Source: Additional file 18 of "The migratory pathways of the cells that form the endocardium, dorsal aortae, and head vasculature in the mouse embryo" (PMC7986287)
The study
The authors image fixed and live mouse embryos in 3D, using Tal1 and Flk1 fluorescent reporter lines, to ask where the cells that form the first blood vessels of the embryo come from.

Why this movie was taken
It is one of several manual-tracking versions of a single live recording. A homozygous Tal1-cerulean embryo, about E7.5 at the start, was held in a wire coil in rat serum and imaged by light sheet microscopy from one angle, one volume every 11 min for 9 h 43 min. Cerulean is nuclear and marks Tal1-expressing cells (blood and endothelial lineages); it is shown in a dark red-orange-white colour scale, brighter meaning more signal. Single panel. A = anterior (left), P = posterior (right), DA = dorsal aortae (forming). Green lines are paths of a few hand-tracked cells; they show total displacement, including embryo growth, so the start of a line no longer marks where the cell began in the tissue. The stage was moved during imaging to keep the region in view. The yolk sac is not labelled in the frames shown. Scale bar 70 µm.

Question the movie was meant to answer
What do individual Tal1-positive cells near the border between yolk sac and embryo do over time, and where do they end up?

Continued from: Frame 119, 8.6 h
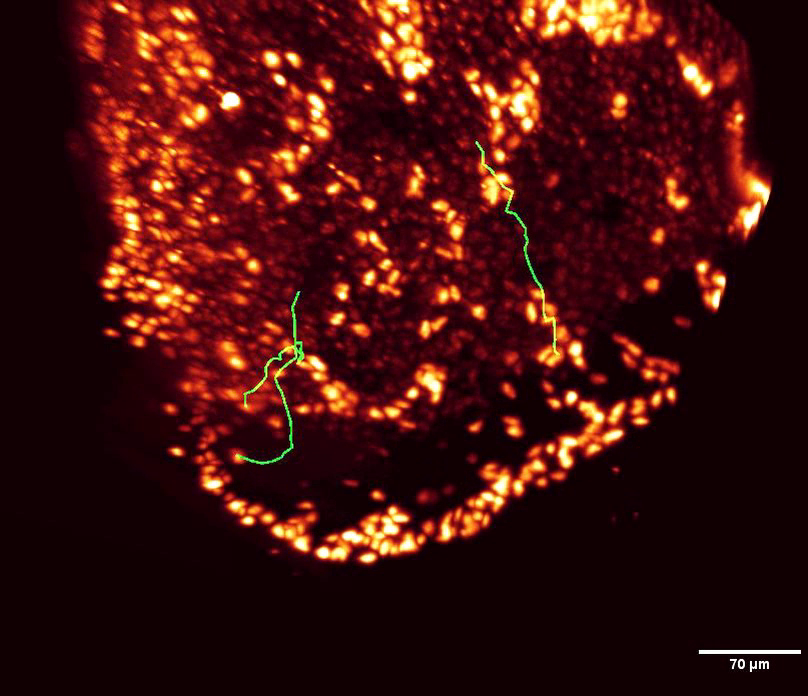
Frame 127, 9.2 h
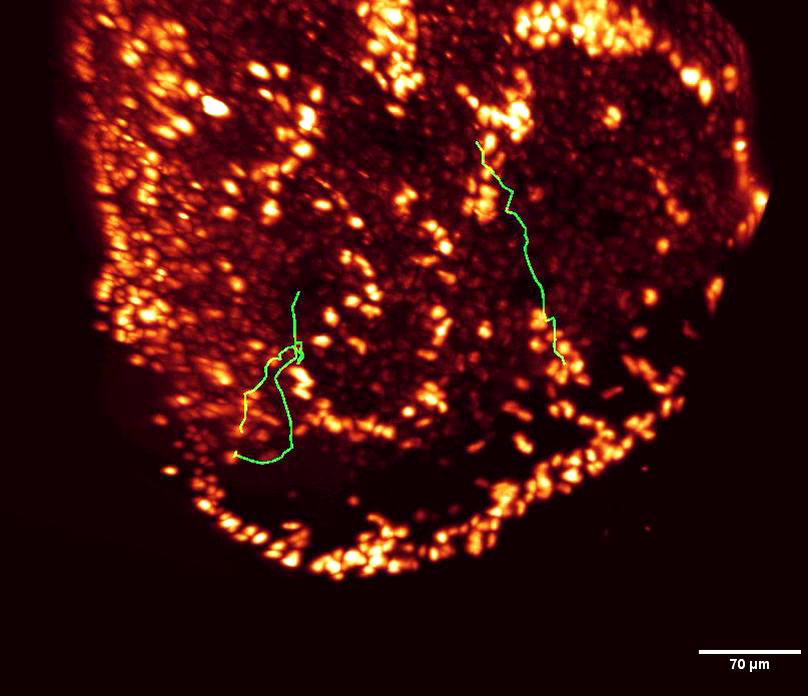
The leading anterior daughter has stalled while the tissue around it keeps advancing, so its approach to the cord has reversed. It moves only about 2 µm, whereas the cord's anterior arm shifts roughly 13 µm distally, and the gap between them widens from about 20 to 30 µm. The narrowing at 8.6 h was therefore not a lasting approach. Its sister travels about 17 µm distally with the yolk sac border, which advances about 14 µm, and halves its distance from the leader to about 17 µm. The leader may have lost traction or be held by tissue at another depth; turning of the embryo could also contribute.

The border arc of bright nuclei stretches and opens small gaps by 9.2 h, so its cells are probably still exchanging contacts.

The first tracked cell moves about 9 µm with its cluster. A gap of about 12 µm, narrower than at 8.3 h, still separates that cluster from the bridge's distal nuclei: the cord has gained neither the tracked cell nor either anterior daughter.

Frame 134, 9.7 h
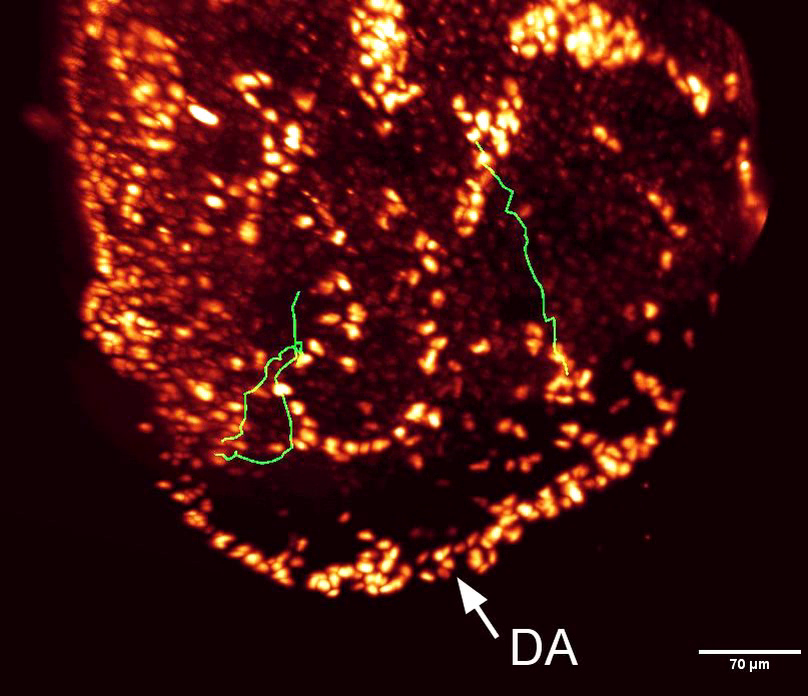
The embryo's distal cord, now identified by the DA label as the forming dorsal aortae, is still advancing and remodelling without gaining the tracked cells. Its tip shifts about 12 µm distally, and small gaps persist beside the clump there, so assembly remains unfinished and no lumen can be confirmed.

The anterior sisters come together again, from about 17 to 10 µm apart. Each moves about 13 µm, mainly anteriorly, and part of this is shared with the nearby cord, whose gap to the leader stays at 30–35 µm. Their wide separation at 6.8 h was therefore not a lasting choice of different destinations. The first tracked cell moves about 7 µm with its border cluster, still separated from the aortic cord.

Nuclei along the yolk sac border again form a more even arc, probably as endothelial precursors re-establish contacts. Between border and cord, one oblong nucleus becomes two by 9.6 h, probably by division, although overlapping neighbours could look similar.

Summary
At 0.0 h, Tal1-positive mesoderm is densest in the presumed yolk sac, with scattered cells along its border with the embryo. Over the next hours these cells spread, some apparently divide, and a few move relative to their neighbours. By 3.9–4.6 h, nuclei along the distal margin form a nearly continuous cord, probably as angioblasts meet and adhere; the DA label at 9.7 h identifies it as forming dorsal aortae. The cord keeps gaining and losing contacts, and no lumen can be confirmed.

From 4.6 to 9.7 h the cord tip and the first tracked cell both shift 120–130 µm, so growth or stage movement accounts for most of that path. The second tracked cell divides at about 5.3 h in the gap between border and cord. Its daughters separate to 54 µm by 6.8 h, then reunite. Posteriorly, links between border and cord come and go: a column parts by 3.9 h, an oblique strand forms by 6.2 h and leaves the cluster by 7.2 h, and a bridge forms at about 7.2 h and breaks by 8.3 h. In the yolk sac, bright nuclei gather into clumps among nuclei that dim steadily.

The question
The movie answers this partly. The tracked cells stay at or near the border and do not join the aortic cord by 9.7 h. The first travels with its border cluster, about 60 µm from the nearest cord nuclei at both 4.6 and 9.7 h. The second divides; one daughter crosses the gap toward the cord (clearest at 6.8 h), but ends beside its sister near the yolk sac border, still 30–35 µm from the cord. These cells therefore show that being Tal1-positive at the border does not commit a cell to the aorta. They do not show that border cells never go there: in a companion tracking of this same recording, other cells followed from the yolk sac border reach the cord, some along the posterior bridge. In quail, too, parts of the aorta come from extraembryonic endothelium (PMC2939056). What separates cells that leave from cells that stay is not visible here. Only two founders were followed, and their tracks begin after about 3 h.

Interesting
1. The sisters separate and reunite. They may explore and then be drawn back by adhesion or guidance cues, or simply wander: in quail, early endothelial precursors move almost randomly once tissue drift is subtracted (PMC2939056). I am fairly sure of the paths, unsure of the cause, and embryo turning may contribute. Membrane-labelled, drift-corrected 3D tracking of many sister pairs, with VEGF signalling inhibited, would test this.

2. Posterior links are temporary. They may be files of cells leaving the border for the aorta, which break behind the last cell, or connections tried and discarded; quail vascular polygons are also continuously rearranged (PMC2939056). I favour transit for the 7.2 h bridge, with moderate confidence, since cells leaving the imaged depth could mimic breakage. A Flk1 membrane reporter, with VE-cadherin staining of embryos fixed at these stages, would show whether true contacts form.

3. Reporter levels diverge in the yolk sac. The typical nucleus there falls to about a fifth of its displayed brightness by 9.7 h, while the brightest yolk sac nuclei and the cord fall far less. Uniform bleaching or rescaling alone does not explain this; depth, and cord nuclei near display saturation, still limit the comparison. It may reflect endothelial and blood fates separating, or cells sorting by fate. I am confident of the pattern but not its meaning. Staining for endothelial and erythroid markers, plus single-cell intensity tracking, would test it.

